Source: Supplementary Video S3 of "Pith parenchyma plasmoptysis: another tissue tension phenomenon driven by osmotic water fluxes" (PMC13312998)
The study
The author cuts pith parenchyma, the innermost stem tissue, out of the growth zone of dark-grown (etiolated) Castor bean (Ricinus communis) hypocotyls, and follows the length of the pieces by time-lapse photography in different media and with or without other tissues attached.

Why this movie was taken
A pith column was cut free along its sides but left joined at its lower (proximal) end to an intact hypocotyl segment containing all tissues ("source tissue"; 10 or 22 mm long in the study, probably 10 mm here, but not stated for the movie). In these experiments the preparation lies under paraffin oil, which provides no external water and prevents evaporation. The file opens with a title card. The view is greyscale under a macroscope, without fluorescent markers; the column projects to the left and the wider piece at the right edge is the hypocotyl segment. Frame interval, duration and scale are not given in the available material.

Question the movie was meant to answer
Does the size or shape of the pith column change over time while it stays connected to the hypocotyl segment, and if so, how?

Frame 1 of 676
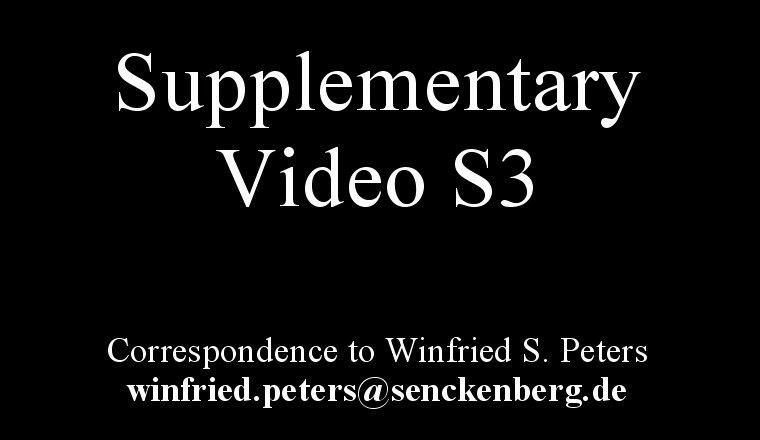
The growth zone of a dark-grown castor bean hypocotyl is a hydraulic and mechanical composite: thin-walled pith parenchyma fills the core, surrounded by vascular tissue, cortex and epidermis. In such stems, turgid pith is classically held in longitudinal compression while the peripheral tissues, the epidermis above all, are stretched. Pith freed from them usually lengthens at once as its walls relax elastically, and isolated pith lengthens much further when given water. Release from compression should lower the pith cells' turgor, and therefore their water potential, so that they tend to draw water in until wall stress rebuilds.

Here the pith column has been freed along its flanks but keeps its basal connection to an intact segment. Paraffin oil offers no water and blocks evaporation, so any sustained gain in pith volume would need water from that segment, through cell walls, living cells or perhaps vascular tissue. Lengthening alone would not prove import, because the column could become thinner at constant volume; width matters too. Uneven lengthening between its flanks would bend it.

The tissue's present state is unknown: this frame holds only the title card, so the column's starting length, width and curvature must come from the first tissue image.

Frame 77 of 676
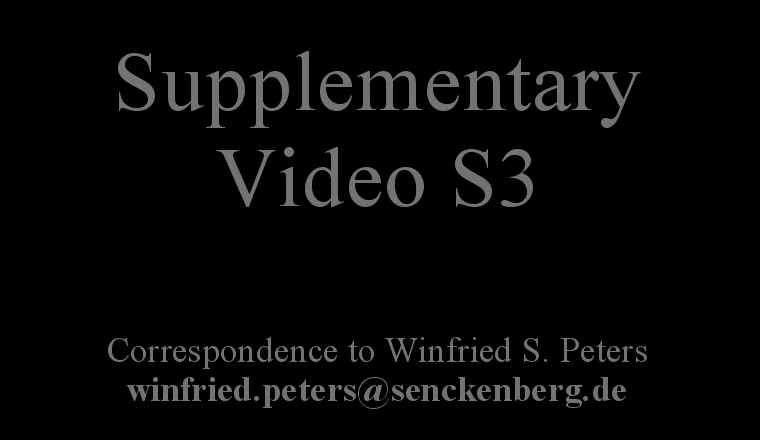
The pith column and its source segment are still out of view: the title card is only fading, so this interval says nothing about whether the tissue has lengthened, thickened or bent. These 76 frames also cannot be counted as experimental time, since the card was presumably added in editing.

One limit applies to whatever comes next. The fast elastic lengthening expected when pith is cut free takes place during dissection, so the first tissue image will probably show a column that has already sprung out. Any further change would then have to come from slower processes, such as water moving in from the attached segment, water redistributing within the column, or gradual yielding of the pith cell walls.

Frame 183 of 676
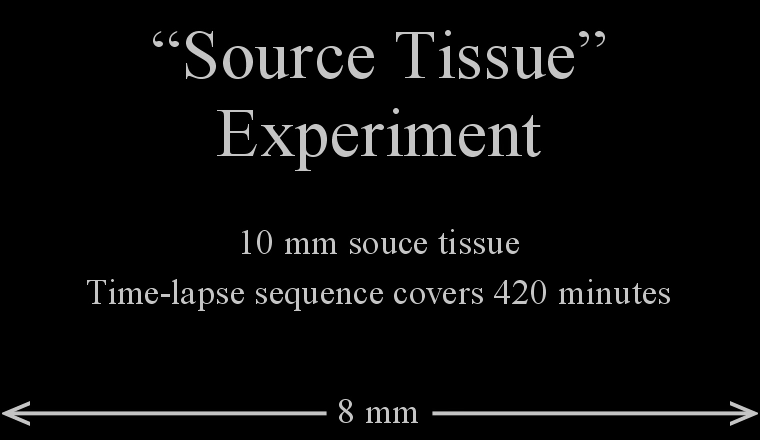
The pith column is still unseen, so nothing can be said yet about its behaviour, but the new card defines the system: a 10 mm source segment, 420 minutes of recording and a field 8 mm wide.

Seven hours is long compared with the seconds to minutes in which single plant cells typically equilibrate with water next to them. It is long enough for the slower processes: water creeping cell to cell along millimetres of tissue, and pith walls yielding under turgor. Timing alone may not separate these, since both can take hours.

The source is also a finite reservoir under oil. Any water the pith gains from it must be lost by the segment's own cells, lowering their turgor and probably slowing further transfer. Because the segment is longer than the field, much of it must lie out of view, so its shrinkage could be missed. Changes in the column's length, width and curvature will have to carry the argument.

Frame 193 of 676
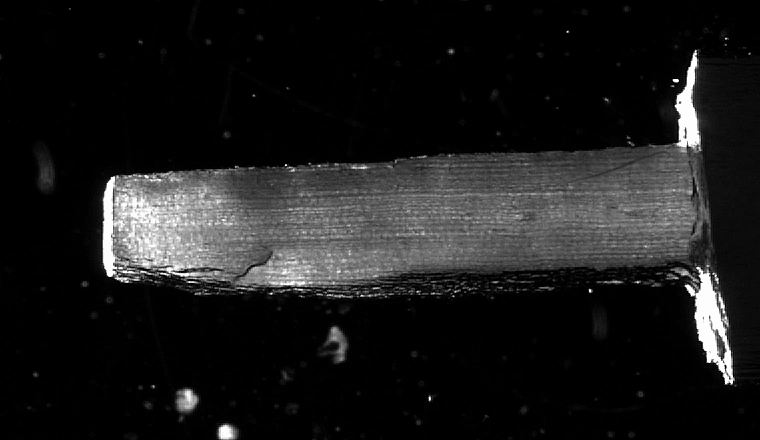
The pith column begins as a nearly straight rod still joined to its source, so its two flanks start at similar lengths. Using the 8 mm field as scale, it projects about 6.2 mm and is about 1.1 mm wide at the free end and 1.3-1.5 mm near the base. The segment is about 3.5 mm across, and less than 1 mm of its 10 mm length is in view.

The pith cells lie in files along the stem axis. Cross walls seem closer together near the free end, while the files look more continuous toward the base. That would fit younger, shorter cells distally, although uneven lighting could exaggerate it.

With its sides under oil, the column's tissue connection to a water supply is its base, so imported water would have to travel up to 6 mm to reach the tip. If that path limits swelling, the base should expand first. The dark crack near the distal flank, probably cutting damage, can serve as a landmark. No change can be judged from this first image.

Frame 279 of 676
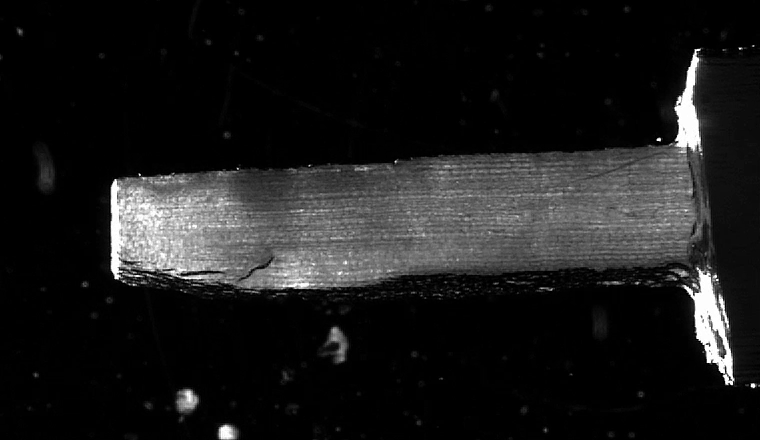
The pith column shortens first and only then begins to lengthen. The opening image is held, and once the tissue starts to move its free end retreats smoothly and ever more slowly over about 12 frames, by 0.11 mm. It then reverses, creeping back out by 0.02-0.03 mm before the interval ends. If the moving images fill the stated 420 minutes evenly, the retreat takes about 12 minutes.

The base stays in place. Marks on the column shorten by about 1.2% overall, by nearly 2% in the distal part and by about 0.6% nearer the base, so all of it takes part but the tip most. The tip also dips about 0.04 mm toward the cracked flank. Width between surface marks hardly changes, so sideways swelling does not explain the shortening.

Part of the tip's retreat may be loss of the wet film on the cut end, whose bright face thins. The rest could be loss of a little water, settling or tilting. Drainage into the source is not needed: a pith piece without a source, under oil in another movie of this study, shortens by about 2% at the start too. Sustained import from the source is not yet demonstrated.

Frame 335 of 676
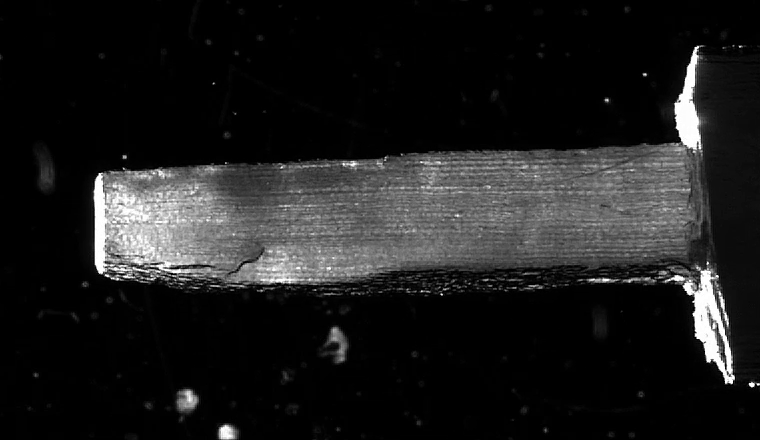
The pith column is now lengthening steadily, so the faint outward creep in the last interval was probably the start of real elongation. The tip advances about 0.17 mm (2-3%) at a nearly constant pace, and its bright cut face changes little in thickness.

The strain is not confined to the tip: the crack and a notch midway along the opposite flank both move outward by about 0.1 mm. Even the basal end of the column moves out about 0.04 mm from its junction while the source's rim stays put. Surface marks stretch about 2.4% in the basal third and 1.2-1.5% farther out. The lead of the basal tissue fits water entering from the source, although stretching or sliding of pith at the junction itself also contributes.

Width across surface marks is unchanged within error, favouring a gain in volume and hence import. However, elongation at constant volume would thin the column by only about 1%, close to what can be measured here, and its depth is unseen. The tip also lifts about 0.05 mm, reversing its earlier dip, so the flanks need not be lengthening quite equally. The visible source shows no clear shrinkage.

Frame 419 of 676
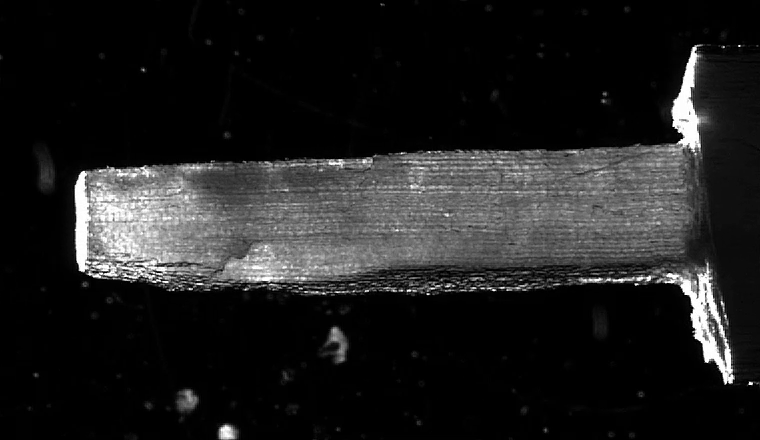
The pith column keeps lengthening, and its free part now stretches almost evenly, with an additional gain at the junction with the source. The tip advances about 0.2 mm (roughly 3%), a little more slowly than before. The notch midway along one flank moves about 0.12 mm. Surface marks stretch by about 2% in both the distal and the basal half, so the early basal lead has nearly gone within the column.

The basal end itself moves another 0.06 mm away from the source, whose rim drifts outward by only about 0.01 mm, and the darker band between them widens. Pith inside the source may be extending and pushing the column out, the junction tissue may be stretching, or a cut around the base may be gaping. The first two would fit water reaching pith nearest the supply; the third would not need it.

Width is essentially unchanged. A 2% stretch at constant volume should thin the column by only about 1%, so this interval alone adds little proof of volume gain, and column depth remains unseen.

The column remains nearly straight, so both flanks lengthen about equally. The crack's dark line thins while a rounded dark patch bulges over its inner end, as if tissue or sap were filling it.

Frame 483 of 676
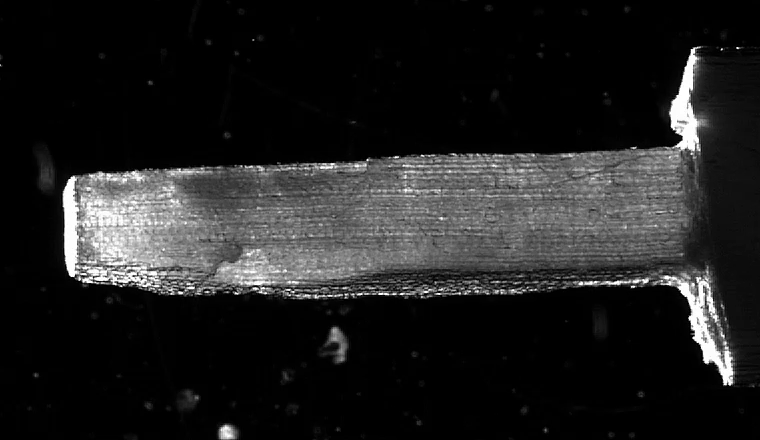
The pith column keeps lengthening, but more slowly. The tip advances about 0.12 mm (roughly 2%), at about 1.9 µm per frame against 2.3 in the previous interval. Surface marks stretch by about 1.3% in both the distal and the basal half, and the junction with the source adds a further 0.03 mm. No front of expansion is seen travelling toward the tip: the whole free column extends and slows together. That fits a shrinking water-potential difference along the column, but stiffening pith walls could look the same.

Width is still unchanged. Measured from the source's rim the column is now roughly 6% longer than at the start, or 4% between surface marks alone. Constant volume would have thinned it by 2-3%, so a net gain of water is increasingly likely, though local width measurements scatter by about as much.

The rounded dark patch at the crack becomes larger and more sharply outlined. Stretching tissue may be pulling the faces apart, or sap may be pooling there and reducing light scatter. The tip dips about 0.05 mm toward the cracked flank, but roughly half of this is a shift of the whole preparation, so the flanks still lengthen almost equally.

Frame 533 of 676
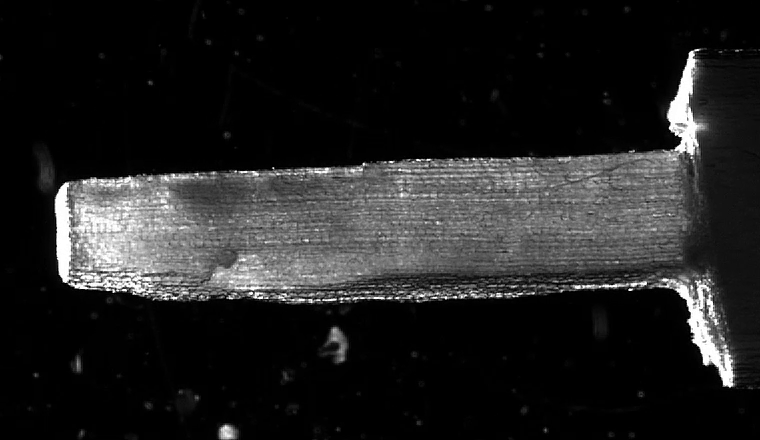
The pith column is still lengthening, and still slowing. Its tip advances about 0.08 mm (1.2%), while the mid-flank notch moves about 0.045 mm, and surface marks show the basal and distal halves stretching almost equally, by about 0.8% each. This slowing fits a shrinking water-potential difference as pith turgor recovers and the source gives up water, but stiffening pith walls could do the same.

Width holds although the column is now about 7% longer from the source's rim, or 5% between surface marks, when constant volume would have thinned it by about 2.5-3.5%. That strengthens the case for import. The source's unchanged width does not argue against it: if both parts are roughly cylindrical, the column's gain is about 0.5 mm³, under 1% of the segment's volume and too little to see.

The whole preparation shifts and seems to roll slightly toward the cracked flank in this interval. The source's surface brightens at the same time, probably because it meets the light differently, so this should not be read as a change in its water content. Beyond that shift the tip dips only 0.02-0.03 mm, so any difference in growth between flanks is slight.

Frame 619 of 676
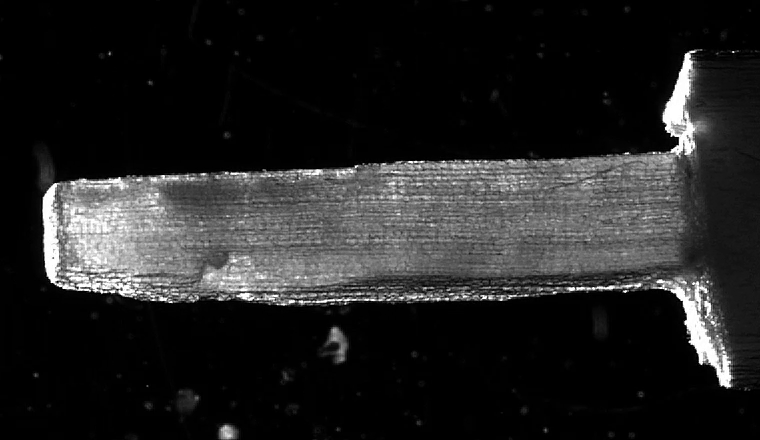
The pith column is still lengthening under oil, at a lower average rate per frame than in the previous interval but without stopping. Its tip advances about 0.13 mm, but the whole preparation drifts outward by about 0.03 mm, leaving real growth of roughly 0.1 mm (about 1.5%) or slightly less. The cut face also looks a little broader and grainier, so slight tilt or a changing sap film may inflate even that.

Between surface marks both halves stretch by the same amount, about 1.2%. Cells close to the source therefore have no visible advantage over those near the tip at this stage, as would be expected if the supply to the whole column, or wall yielding throughout it, sets the pace rather than a gradient along the pith.

Width is unchanged, so the pith cells are still probably gaining volume, mainly along the stem axis; reinforcement of their walls around the girth would favour this. Persistent slow growth could reflect wall yielding that keeps turgor from fully recovering, continued delivery through a resistant path, or both; length alone cannot separate them. The column stays almost straight, so its flanks remain closely matched.

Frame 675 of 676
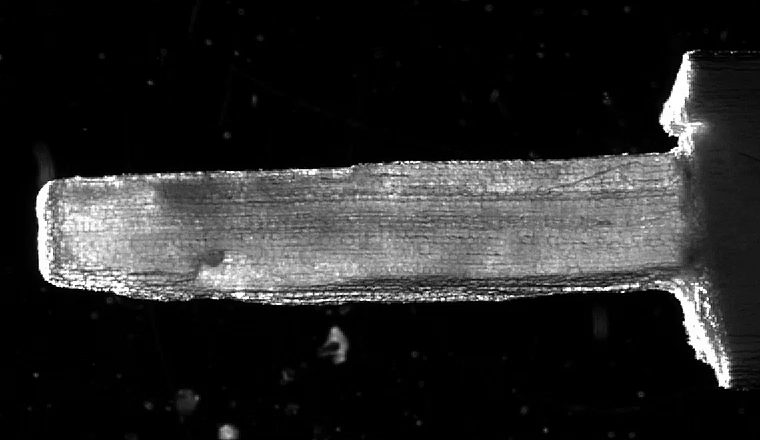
The pith column is still lengthening when the recording ends, so it has not clearly reached equilibrium with its source, but it keeps slowing. Its tip advances about 0.06 mm, of which perhaps 0.01-0.02 mm is drift of the preparation. Both halves stretch by just under 0.6%, and the rate per frame is about a quarter lower than in the last interval.

The basal half becomes about a quarter brighter, the middle less and the tip not at all, while cell outlines and dark lines between files sharpen. More light is being scattered there. Swelling cells may be absorbing a surface sap film and so exposing their relief, or gas may be entering spaces between files as water leaves them; filling of gas spaces by liquid should do the opposite. A small change in tilt or lighting could look similar.

Over the whole recording the column gains roughly 10% in length from the source's rim. About 7% is stretch between surface marks; the rest comes from the junction and the thickening cut face. No consistent thinning accompanies it, though constant volume predicts 3-5%. That supports net water import, most plausibly from the source, with expansion mostly axial and nearly straight. Depth and most of the source remain unseen, and a source-free column under oil for equally long is the comparison needed.

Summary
The pith parenchyma normally pushes against stretched outer tissues. Freed along its sides, it loses that restraint, so its cells should have lower turgor and draw in water. Under oil, the only sizeable external supply is the attached source segment. The card gives 420 minutes; the opening image is held until about frame 257, and the remaining frames correspond to about one minute each.

The column starts 6.2 mm long and nearly straight (frame 193). Over about 12 minutes its tip retreats 0.11 mm while the tissue shortens by about 1%, most strongly distally. It reverses near frame 270 and is back to its starting length near frame 305-310 (about 50 minutes). It then lengthens to the end, always more slowly: the tip's speed falls from about 3 µm per minute (frames 279-335) to about 1 (frames 619-675). The basal tissue leads only at first; from about frame 335 both halves stretch almost equally. Corrected for drift, the gain from the source's rim is about 0.6 mm, or 10%. Of this, about 0.4 mm is stretch along the visible column (7% between surface marks); the rest arises at the junction with the source and in the thickening cut face. Slow water delivery, wall yielding, or both could set this pace.

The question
Yes: the connected pith column changes size, mainly by lengthening after a brief shortening, while its shape stays nearly straight. Compare frames 193, 269, 335, 533 and 675. Its width shows no consistent change: local values scatter by up to 4% either way, averaging near zero. Constant volume would have thinned it by 3-5%, so the cells probably gained water, most plausibly from the source.

The movie answers the question about length and visible shape clearly. It answers the source of the change only partly: column depth and most of the segment are unseen, and this is one preparation. In another movie of the study (S2), a source-free pith piece under oil also shortens at first, by about 2%. It then regains only about 0.5% before water is added. That observation seems to last only some 20 minutes, and its rate of regain is not clearly lower than the connected column's, so it does not replace a source-free control of equal length. The final length is not settled, because growth continues at frame 675.

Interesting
1. The pith's response seems to depend on how fast water arrives. Given a water drop, the S2 piece lengthens by about 15% within minutes and then shrinks to about 8% below its earlier length. Pith in movie S1 also expands and contracts, and its cells release starch grains. The connected column shows no such collapse. Slow supply may let walls yield without cells bursting. Confidence is moderate. Vary the supply rate and score cell rupture.

2. The column's basal end moves about 0.2 mm away from its starting place while the source's rim drifts only about 0.05 mm. The inner cut face beside it moves about 0.1 mm more than the rim. Pith inside the source may be extending and dragging its neighbours, junction tissue may be stretching, or a cut around the base may be gaping. Confidence is low to moderate. Image the cut face from the side, with and without pith.

3. The tip's square corners become rounded and its cut face thickens by frame 675. Central files may outgrow damaged flank cells, sap may be exuding, or the tip may be tilting. Confidence is low. Blot the face, or stain cell walls and section it.

